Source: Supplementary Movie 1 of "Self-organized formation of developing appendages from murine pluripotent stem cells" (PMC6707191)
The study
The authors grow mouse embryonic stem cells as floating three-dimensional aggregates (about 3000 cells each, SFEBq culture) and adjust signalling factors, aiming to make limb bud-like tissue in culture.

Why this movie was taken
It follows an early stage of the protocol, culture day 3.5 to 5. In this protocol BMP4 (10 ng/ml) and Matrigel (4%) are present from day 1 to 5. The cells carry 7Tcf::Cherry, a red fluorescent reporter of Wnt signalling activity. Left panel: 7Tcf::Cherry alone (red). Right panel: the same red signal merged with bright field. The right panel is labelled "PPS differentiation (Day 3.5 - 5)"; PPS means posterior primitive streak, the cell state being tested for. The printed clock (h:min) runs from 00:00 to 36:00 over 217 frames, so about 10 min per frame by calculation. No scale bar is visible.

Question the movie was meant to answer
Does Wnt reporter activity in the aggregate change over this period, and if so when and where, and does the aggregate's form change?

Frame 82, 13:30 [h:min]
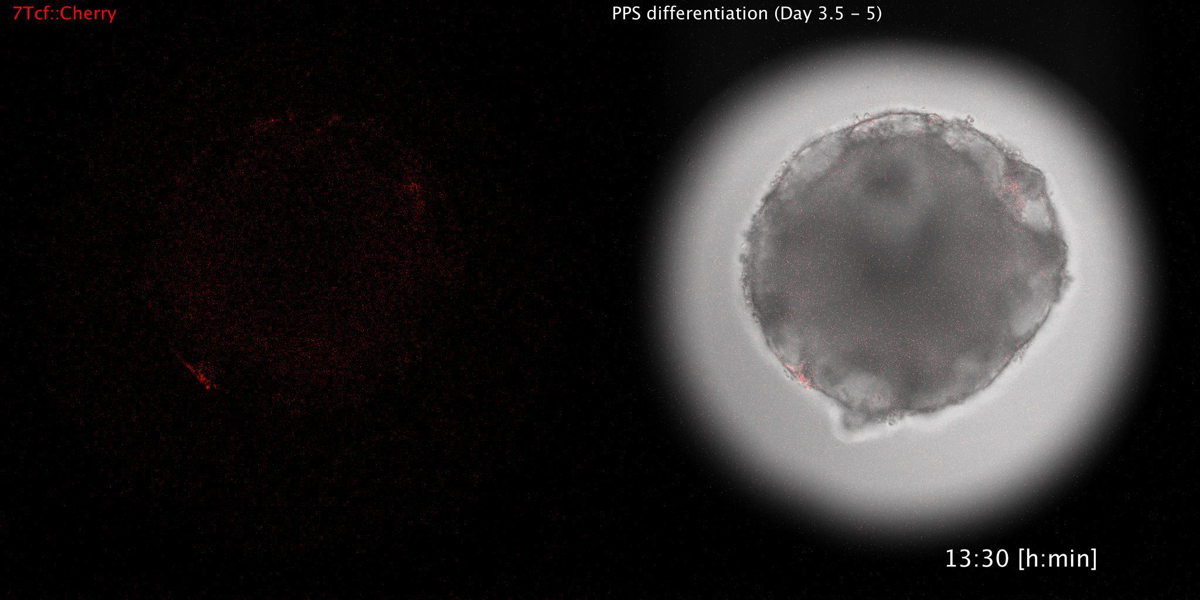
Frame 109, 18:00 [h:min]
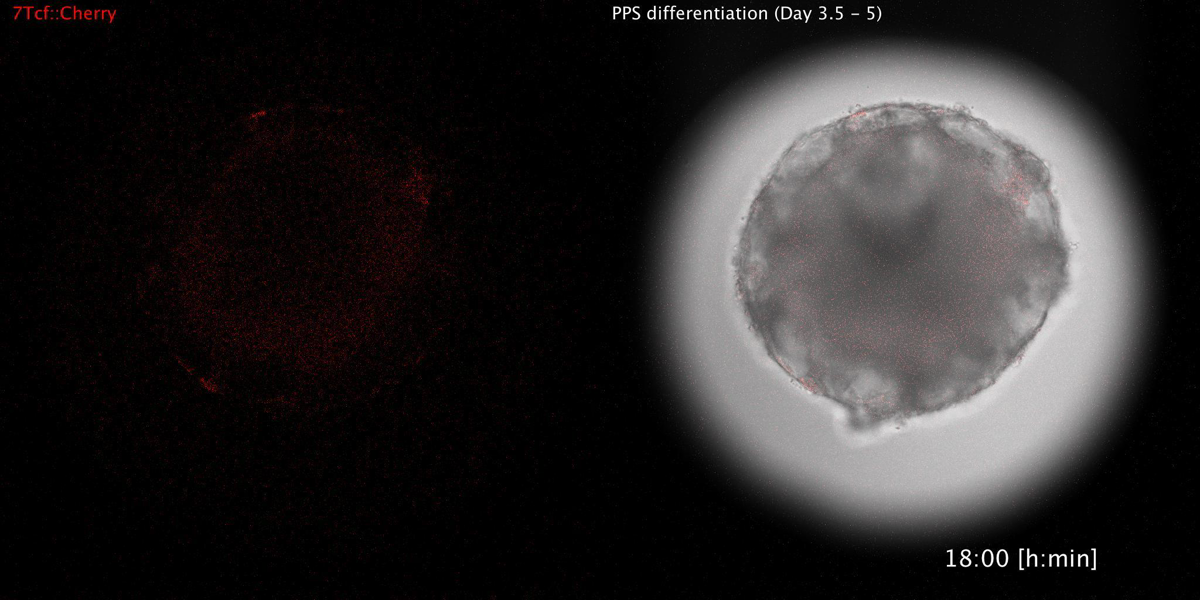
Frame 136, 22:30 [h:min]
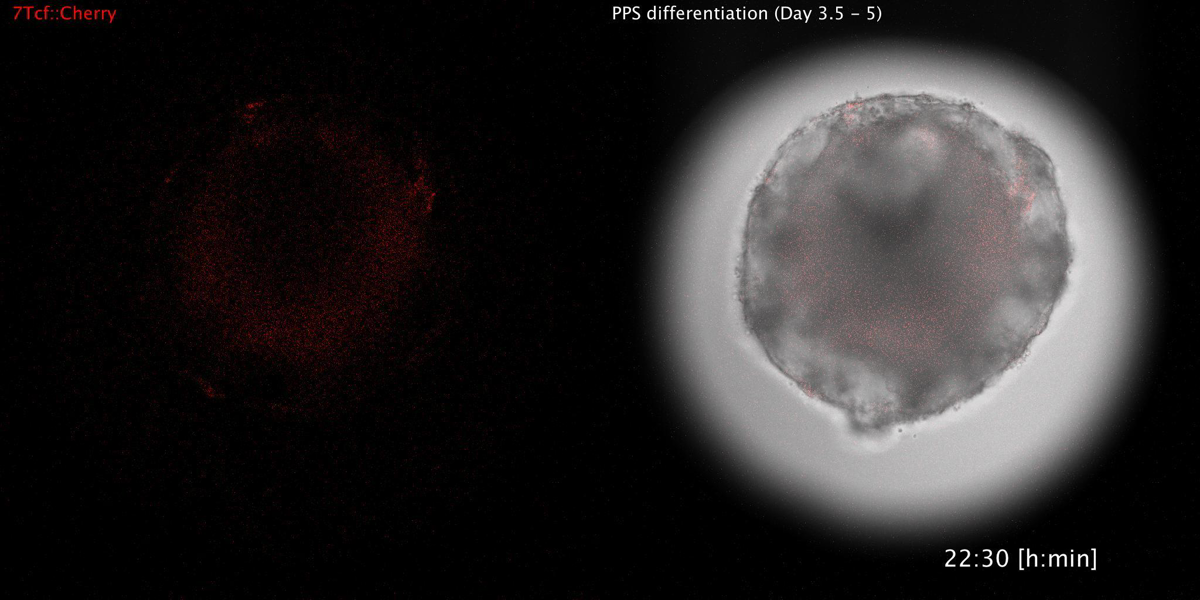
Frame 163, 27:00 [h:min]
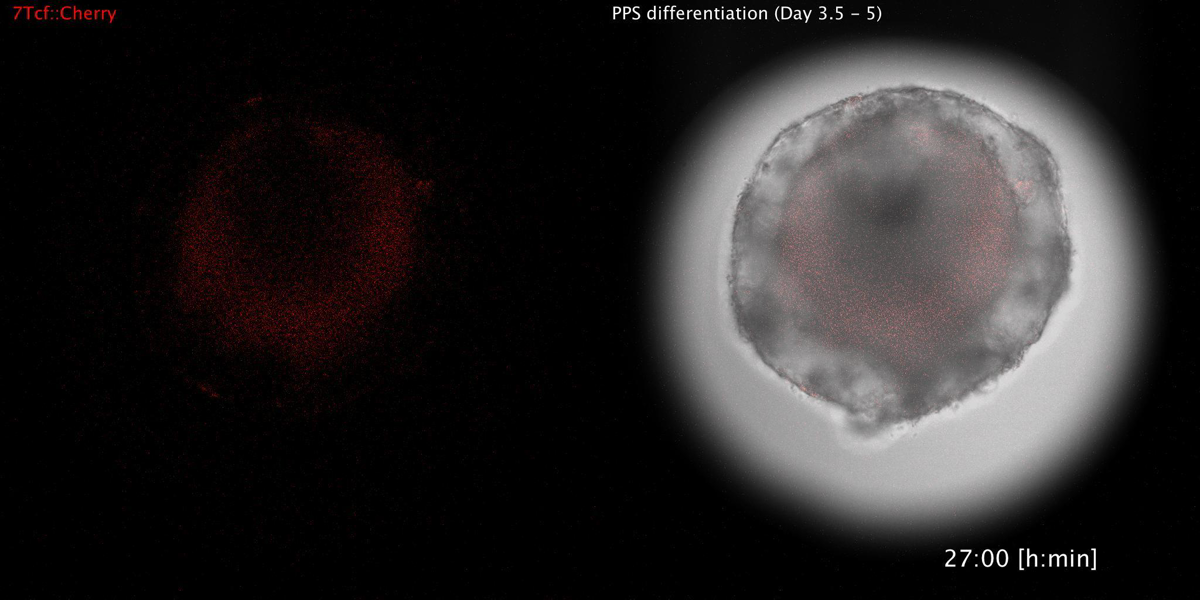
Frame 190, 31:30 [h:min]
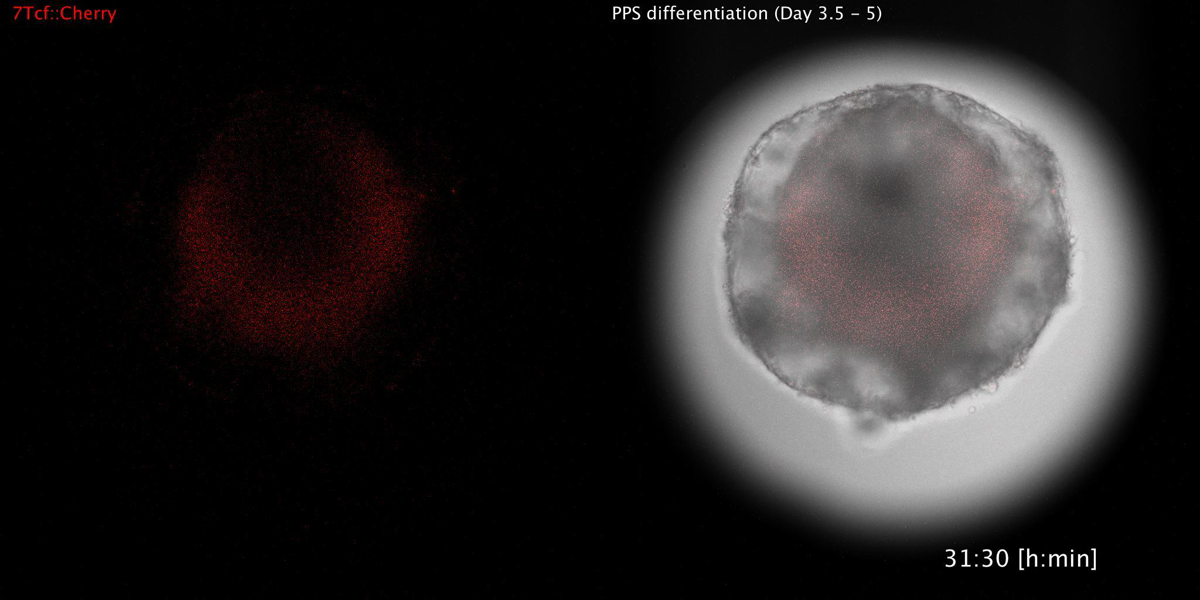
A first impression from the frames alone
The core condenses or loses peripheral cells while the outer layer expands, as its Wnt output rises. Seen: at 13:30 dense tissue reaches close to the outer layer around most of the circumference. By 36:00 it is a smooth-edged core about two-thirds of the aggregate's width although the aggregate has grown, so the dense region does not keep pace and seems to shrink in absolute width. The main separation (about 18:00 to 27:00) overlaps the main Cherry rise. Inference: three processes could act: compaction of Wnt-positive cells, sorting of positive from negative cells, or fluid and matrix loosening the periphery. Compaction would also raise Cherry per area, so part of the apparent Wnt rise could be cell density. The notes describe the separation but not this possibility.

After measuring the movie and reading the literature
Outer shell balloons as Wnt-positive core narrows slightly
In one filmed stem-cell ball the outer skin balloons steadily away from a dense inner mass; the glowing Wnt-reporter zone inside narrows by about 7-10%, but whether the inner tissue itself shrinks cannot be settled, and that narrowing is too small to explain the rise in glow.

Three tests that this claim needs cannot be run here: 3D core volume, nuclear density over time, and cell tracking. Everything below concerns one aggregate in one movie, so it cannot speak for aggregates in general.

What is clearly seen is a shell expanding around a dense inner mass. Outline diameter widened on 18 of 18 axes in each of three successive periods and by 12% from frame 85 to 217. Growth was nearly steady from the first frame, so it neither begins with nor specifically tracks the later Cherry rise.

Whether the inner mass contracts is contradictory. For contraction, the Cherry zone narrowed on all 18 axes by two measures, 10.5% at half-maximum from frame 85 and 6.9% at its steepest edge from frame 109. Against it, bright-field texture at the core edge moved outward on average from frame 82 to 163, although 4 of 8 sectors at one radius and 2 of 8 at another moved inward, as did the innermost rings on average. A synthetic 5% core shrinkage beneath an expanding rim was recovered as inward in 8 of 8 sectors, so uniform contraction of that size should have shown. Real images, however, mix core with overlying shell. The bright-field edge itself is too noisy to decide. Cherry narrowing could reflect a shrinking expression zone or fading haze as well as tissue contraction.

Could crowding explain the brightening? If the Cherry narrowing were isotropic shrinkage, density would rise about 1.24-1.40 fold (calculated). Total Cherry rose about 3.3-fold from frame 85 to 217. Background drift and the lack of depth information make this a bound, not a proof.

The paper already reports the main event. It says the outermost layer balloons until day 5, cites this movie and interprets the layer as presumptive amniotic membrane. Its sections mark separation from day 3, and Figs 1 and 6 draw the gap. Movie 2 shows the membrane being removed. In one day-5 aggregate treated with a Wnt inhibitor for 12 h, Cherry is lost while a dark core in a lighter shell remains; this says nothing about how it formed. A constitutive nuclear label is shown at day 5 only. Cherry-positive sorted cells are enriched in primitive-streak transcripts, consistent with a cell state rather than crowding alone.

The cause of separation is untested. The mouse exocoelom forms by coalescing lacunae of unknown mechanism; separation by cell type occurs in gastruloids. What remains new is small: a modest narrowing of the reporter zone in one aggregate, of undecided meaning.

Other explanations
1. Modest core compaction together with shell ballooning (about 20%). For: Cherry zone narrows on 18/18 axes by two measures; inward flow in some sectors and innermost rings. Against: mean edge flow outward, bright-field edge mixed. A shrinking or inward-shifting expression zone, or fading haze, would also narrow Cherry without tissue contraction.
2. Sorting, or transfer of peripheral cells to the shell (about 10%). For: dark bridges and clumps span the gap. Against: none positive; shell Cherry sum does not fall, but no cells are resolved, so untested.
3. Optical or display effect only (about 5%). Overlying shell at 13:30 can be counted as core, and display background drifts; it cannot make the outline widen on 18/18 axes.

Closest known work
PMC6707191 (source, opened): nearest known; same ballooning membrane and inner Cherry rise. Left as new: only the measured outline growth and the small Cherry-zone narrowing in one aggregate.
PMC3163621 (passages opened): mouse exocoelom arises by lacunae that coalesce; similar patchy spaces, but in embryonic extraembryonic mesoderm, mechanism stated unknown.
PMC9033300 (passages opened): E-cadherin islands separate from T-Bra cells in gastruloids; precedent for sorting, no ballooning membrane.
PMC13160121 (abstract only): WNT-activated cells segregate into a hemisphere; not opened.

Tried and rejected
Fixed-threshold core area follows uneven illumination and failed at frame 217. First outer tracer cut into late bright pockets and was replaced; shell sums from it slightly undercount. Bright-field core edge is noisy per axis. My first draft gave Cherry narrowing as 4-7% from three axes; all 18 axes give 6.9% (fall-off, from frame 109) and 10.5% (half-maximum, from 85), so I raised it and weakened the verdict from "not supported" to "cannot tell". I also dropped a by-eye claim that DAPI density did not change between days 4 and 5, since I did not measure it. Checks (no output), 19 and part of 32 (errors) gave no usable result; repeated in 9, 24 and 33.

